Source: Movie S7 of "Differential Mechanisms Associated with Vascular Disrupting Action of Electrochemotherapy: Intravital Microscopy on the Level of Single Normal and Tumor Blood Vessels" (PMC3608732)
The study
The authors grow human HT-29 colorectal carcinoma tumours in the skin of living, anaesthetised SCID mice fitted with a dorsal window chamber. They film tumour blood vessels and the surrounding normal vessels after electric pulses alone (electropermeabilization, EP) or pulses combined with the drug bleomycin (electrochemotherapy, ECT).

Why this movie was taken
It is the low-magnification (20×) view of the ECT condition, covering the tumour and the vessels around it. Bleomycin (100 µg) was injected 3 min before 8 pulses (1300 V/cm, 100 µs, 1 Hz). Electrodes enclosed the tumour and about 1–2 mm of surrounding tissue. 70 kDa fluorescein-dextran was injected into the retro-orbital plexus 1 min after the pulses. Grey-scale fluorescence shows where the dextran is: inside vessels carrying it, or in tissue if it has left them. The tumour is not marked in the frames seen. The printed clock counts from the pulses, from 1 to 60 min; the text says 20× images were taken every 10 min. Scale bar 2 mm.

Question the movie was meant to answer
Where is the dextran found in the vessels and tissue of this field after ECT, and how does this change with time?

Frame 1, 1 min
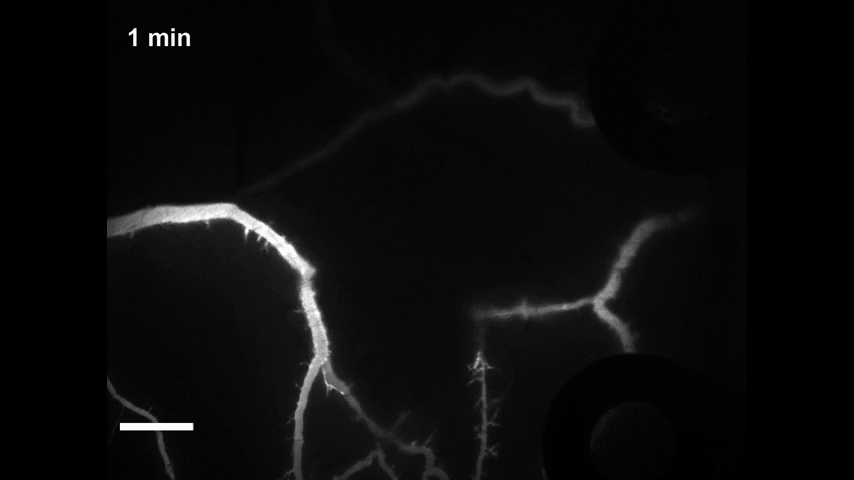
The system is the blood supply of mouse skin carrying a human tumour graft. Feeding arterioles and draining venules branch into capillaries, whose endothelial cells, held together by junctions, normally keep most 70 kDa dextran in the plasma. The dextran therefore reports two things: which vessels receive labelled blood and where the wall lets it out. In other work, electric pulses make arterioles constrict and disturb endothelial junctions, so delivery can fall while leakiness rises. Bleomycin, which enters permeabilized cells and cuts their DNA, could add slower endothelial damage.

At 1 min, labelled plasma is confined to the larger vessels. One trunk and its branches are strongly filled with fairly sharp edges, while a winding vessel across the field is only faintly labelled. Side branches carry dextran only as short spurs along the trunk, and two vessels near the middle of the field lose their signal where they approach each other. The tissue between vessels is dark, so no leakage is evident yet. The missing fine network probably reflects pulse-induced constriction, but the dextran has only just been injected and may still be spreading; focus may also dim some vessels. Without a pre-pulse frame or a marked tumour, I cannot yet separate these or say which vessels feed the tumour.

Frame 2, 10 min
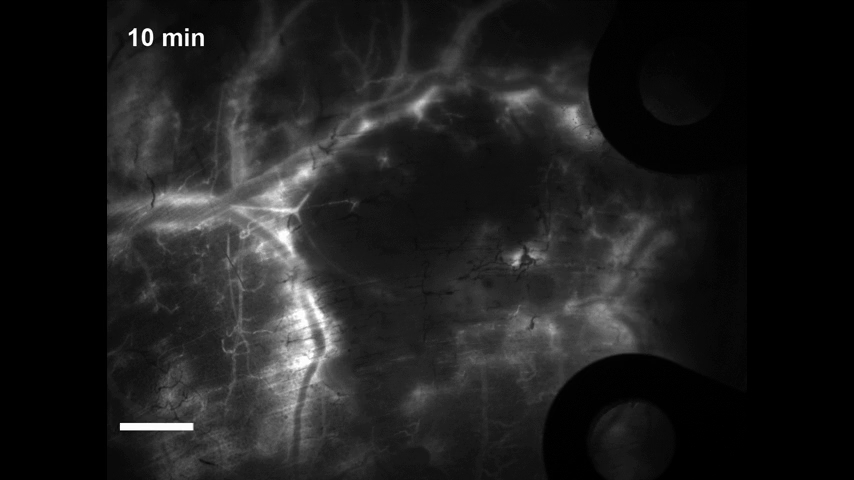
Between 1 and 10 min the vessel walls stopped holding the dextran. The trunk and its descending branch now run as darker lumens between bright, diffuse cuffs, so labelled plasma has crossed the wall and pooled alongside. That contrast reversal cannot be explained by exposure alone, though falling plasma dextran and light-absorbing red cells probably help darken the lumens. In cultured endothelium, pulses disrupt cytoskeleton and junctions within minutes. This probably acts here too: the authors' pulses-only film also shows dark lumens in labelled tissue by 10 min, while their untreated film keeps dextran in the vessels. Pulses alone can therefore start such a leak. Bleomycin may still add to it, since in endothelial monolayers it made the early permeability rise steeper (PMC3531359).

Flow has also reached more vessels: the winding vessel's tributaries and fine looping branches now carry dextran, so constriction has probably eased, or the tracer simply arrived late. Slow entry is expected, because pulsed mouse skin took about 10 min to fill where unpulsed skin took 2 (PMC3464392). Recovery is incomplete. Thin dark branching vessels stand out against leaked dextran, probably holding stagnant, unlabelled blood. A large central area remains mostly dark despite leakage around it; it may be poorly perfused tumour, but the tumour is unmarked and thick tissue could also hide signal.

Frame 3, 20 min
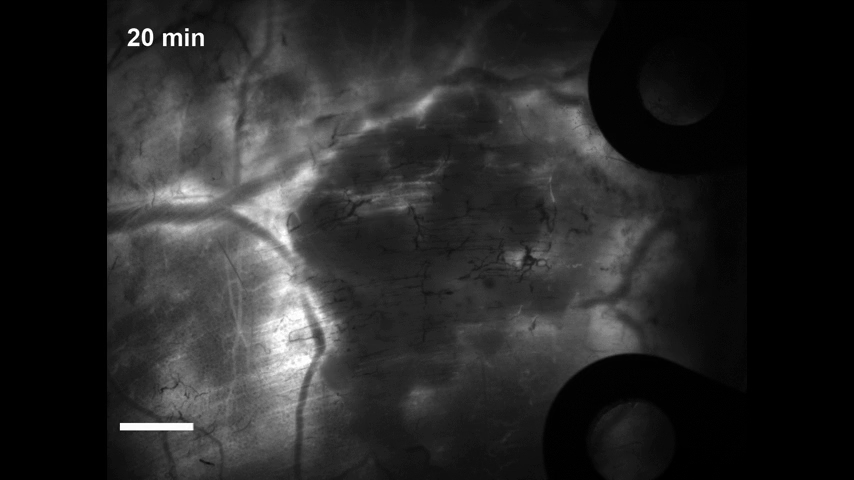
Leakage has gone from local to widespread: dextran now fills much of the interstitium around the trunk, across the surrounding tissue and beside the vessels on the far side, where only cuffs and patches stood at 10 min. Pooling next to the large vessels fits continued escape through their walls. Diffusion cannot have carried it across millimetres: at the diffusivity fitted for 70 kDa dextran in tumour tissue (PMC3615073) it would move less than 0.1 mm in 10 min. Small vessels throughout the tissue have therefore probably leaked too, with interstitial flow perhaps helping. The contrast reversal now includes vessels that were still labelled at 10 min, such as the trunk's upward branch and much of the winding vessel. Their plasma has probably lost dextran through leaky walls, while red cells absorb light, so dark lumens need not mean stopped flow. Whole-body clearance explains little, because vessels in the authors' untreated film keep their label at this time.

Most fine looping branches have faded into the haze, through tracer loss, masking or renewed closure. The central area still lags, but faint signal and parallel streaks have entered it, perhaps dextran seeping between muscle or collagen fibres. More dark branching vessels appear there as the background rises, so they were probably already present and unlabelled.

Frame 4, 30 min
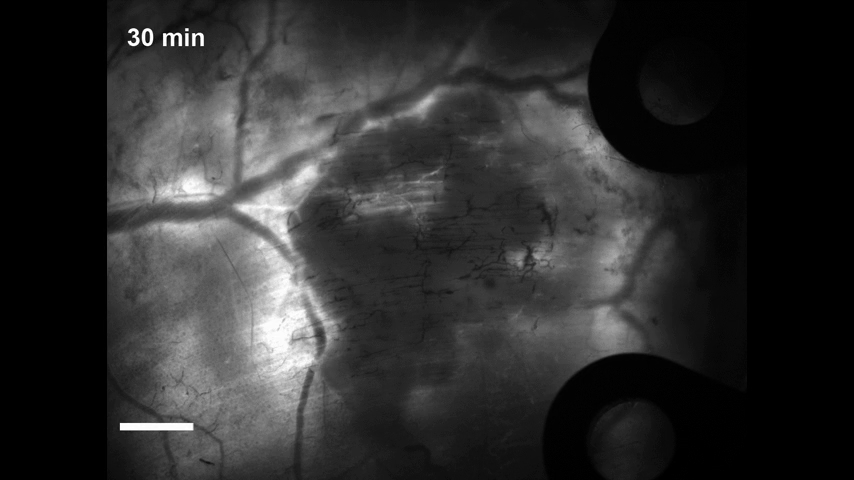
Leaked dextran keeps accumulating in the interstitium. The tissue below the trunk, mottled at 20 min, is now brighter and more evenly labelled, as expected if small vessels there keep leaking and the label evens out over short distances. The winding vessel has become a continuous dark lumen, and the pair of thin labelled vessels below the trunk has almost vanished, so plasma is probably still losing tracer relative to tissue.

The descending branch now shows a break of about 0.3 mm in its dark lumen, with a blunt edge below it, at the fork where a side branch carried label at 1 min; it was continuous there at 20 min. Probably its red-cell column has parted, through focal constriction or sluggish flow with a plasma gap. This is distinct from an older interruption higher up, where bright fibres have crossed the vessel since 10 min. Flow itself is not visible.

The central area still lags, but its label now includes fine branching strands, and some dark vessels beside them have lost contrast. Labelled plasma may be re-entering a few unlabelled vessels, which would mean they were not permanently blocked; leaked dextran tracking along them, or a focus shift, could look similar.

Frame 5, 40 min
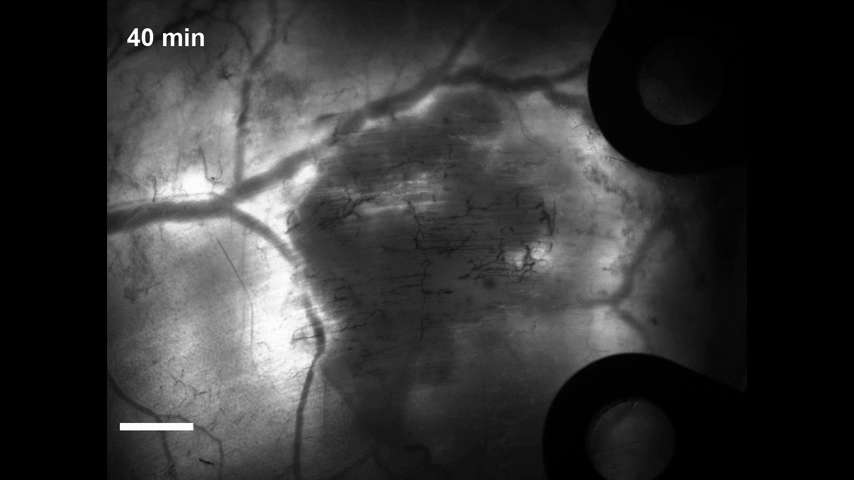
Leaked dextran still persists and increases: the tissue between the trunk's fork and the descending branch is now more uniformly labelled, while larger lumens stay dark. Tissue below the trunk gains about a fifth in brightness, whereas tissue beyond the lower edge of the central area barely changes, so an exposure change is an unlikely cause; continued leakage probably contributes, with some redistribution. The central area still lags, although its upper part is filling; dextran delivery or visibility remains poor lower down.

The clearest change is inside the vessels. The descending branch's dark column is continuous again across the 30 min break at its fork, so the interruption was temporary, favouring a plasma gap or brief constriction over lasting closure. Several fine strands that carried label in the central area now appear as dark branches along much the same paths. That reversal supports the reading that labelled plasma briefly occupied real vessels there; red cells have probably since refilled them, or their plasma lost tracer. Refilling would imply some blood movement, but not sustained perfusion, since packed, nearly stagnant red cells would look equally dark.

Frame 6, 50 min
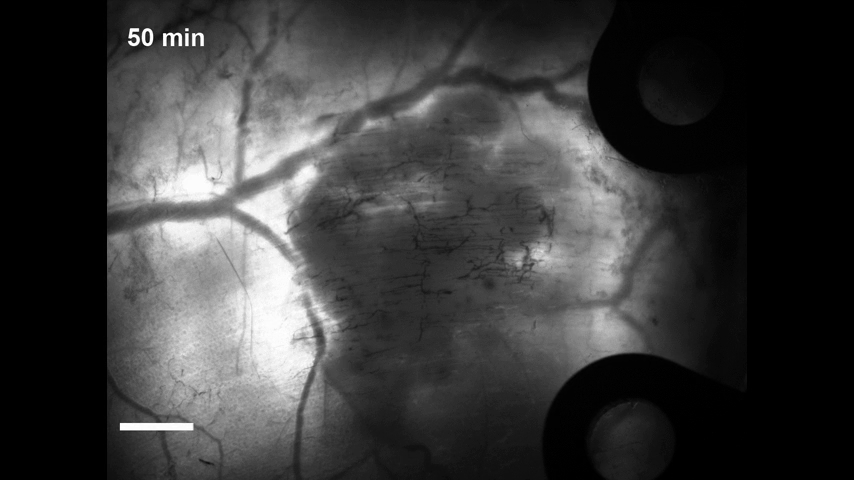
The thin vessels below the trunk now show the contrast reversal that the larger vessels showed earlier. The companion vessel, which faded into the haze at about 30 min and was only partly traceable at 40 min, is now a dark line running down beside its neighbour. Its plasma has probably become poorer in dextran than the tissue around it, and red cells absorb light. Its return argues against permanent loss, but does not prove flow.

Around the fork and descending branch, the interstitium stays strongly labelled and the intense zone has widened clearly. Tissue on the far side of the central area gains about as much, so the increase is not confined to the trunk and leaked dextran is not being cleared faster than it arrives. Further leakage is possible but hard to separate from redistribution. The central area still lags. Most of its dark vessels are unchanged, but another strand, labelled at 20 and 30 min, now stands out dark, so loss of label inside these vessels continues.

The descending branch stays continuous at its fork, so the 30 min break there has not returned. The interruption higher up persists under bright streaks, as since 10 min, and is probably labelled fibres masking the vessel.

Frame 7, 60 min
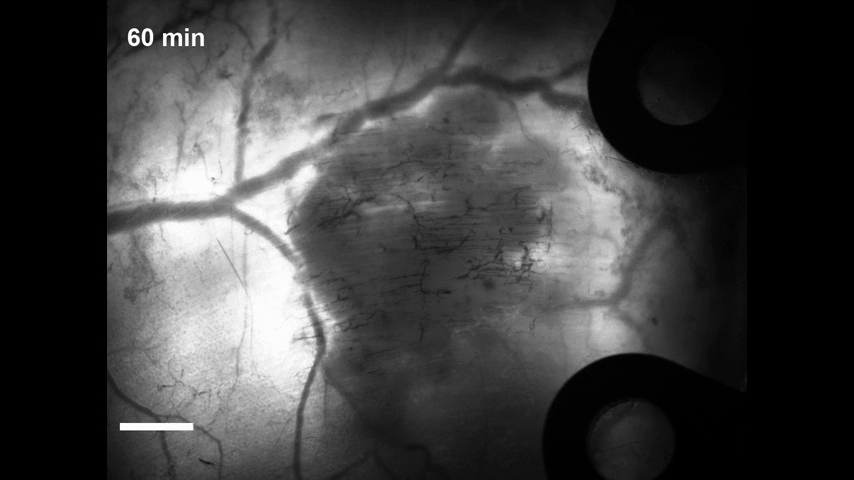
Leaked dextran is still accumulating, or at least not clearing: the strongly labelled interstitium around the fork and beside the descending branch has widened again, and the tissue below the trunk is brighter. Much of the brightest zone is near saturation, but tissue below the trunk is not, and there the gain has slowed from about 75% between 10 and 20 min to about 10% in this interval. Net entry is therefore probably slowing, as walls reseal or plasma loses tracer; a small exposure shift could account for part of this last gain, and brightness does not give an absolute leak rate. The trunk, its branches and the winding vessel remain dark lumens, so an hour after the pulses tracer lies mainly outside the vessels.

Even over an hour, a 70 kDa dextran would diffuse only about 0.2 mm in tumour-like tissue (PMC3615073). Labelling across millimetres still points to leakage from small vessels throughout, or interstitial flow.

The millimetres-wide central area stays darker, its branching vessels almost unchanged, consistent with poor local delivery or with thick tissue hiding signal. The descending branch remains continuous at its fork; its higher interruption persists in place under bright streaks, favouring masking by fibres there. Pulses alone caused comparable leakage in the authors' companion film, so bleomycin's contribution remains unresolved.

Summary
Arterioles and venules serve this skin, and their endothelium normally keeps most 70 kDa dextran in plasma. The dextran therefore reports both delivery and wall leakiness. At 1 min it filled only larger vessels, some faintly; side branches were short labelled spurs and the tissue was dark, consistent with constriction or incomplete arrival. By 10 min more vessels carried label, but dextran had also crossed the walls and formed bright cuffs. By 20 min it was widespread in the interstitium, too far from the large vessels for diffusion alone, so small vessels probably leaked too. Most large vessels appeared as dark lumens, probably because plasma lost tracer while red cells absorbed light. From 30 to 60 min the tissue label spread and strengthened around the fork and descending branch and on the far side, by smaller steps and without visible clearance. A central area stayed darker, crossed by thin dark branching vessels, though its upper part slowly gained label. Pulse-induced opening of endothelial junctions probably drove the early leak; bleomycin may add to it, but was not isolated here.

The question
The movie answers this partly. For the larger surrounding vessels the sequence is clear: dextran is inside them at 1 min, lies in cuffs outside them by 10 min, fills much of the tissue by 20 min and remains there at 60 min. The 1, 20 and 60 min frames show this best, with 10 min marking the onset. The central area receives less visible dextran throughout. It may be the tumour, with poor perfusion, but it is unmarked and thick tissue could hide signal. Unsaturated tissue below the trunk brightened by about 75% from 10 to 20 min but only about 10% from 50 to 60 min, so net entry probably slowed; absolute leak rate and flow are not visible. The authors' untreated film shows a fine network already filled at 1 min after injection and dextran held in vessels for 60 min, while their pulses-only film shows dark lumens and widespread tissue label by 10 to 20 min. Leakage here is therefore a treatment effect that pulses alone can produce. With one film per condition, no extra effect can be assigned to bleomycin.

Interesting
First, at 1 min labelled plasma stopped a short way into many side branches. Constriction may begin near branch origins, as at precapillary sphincters; moderately likely, though tracer was injected only moments earlier and late arrival could look similar. Test: film before and during pulses with dextran already circulating, with and without a vasodilator.

Second, thin dark vessels in the central area kept nearly the same pattern from 20 to 60 min, but at least one was dark at 20, labelled at 30 and dark again at 40 min. They may hold packed, slow red cells with intermittent plasma entry; stacked red cells were found in pulsed mouse skin at 1 h (PMC3464392). Moderately sure of the vessels, unsure of flow. Test: track labelled red cells and inject a second-colour dextran at 60 min.

Third, strong tissue label extends more than 2 mm from the central area's edge. If that area is the tumour, leakage or interstitial transport may reach beyond the electrodes; low confidence, because electrode positions are not visible. Test: mark tumour and electrodes, model the field, and compare sham and pulses-only mice.

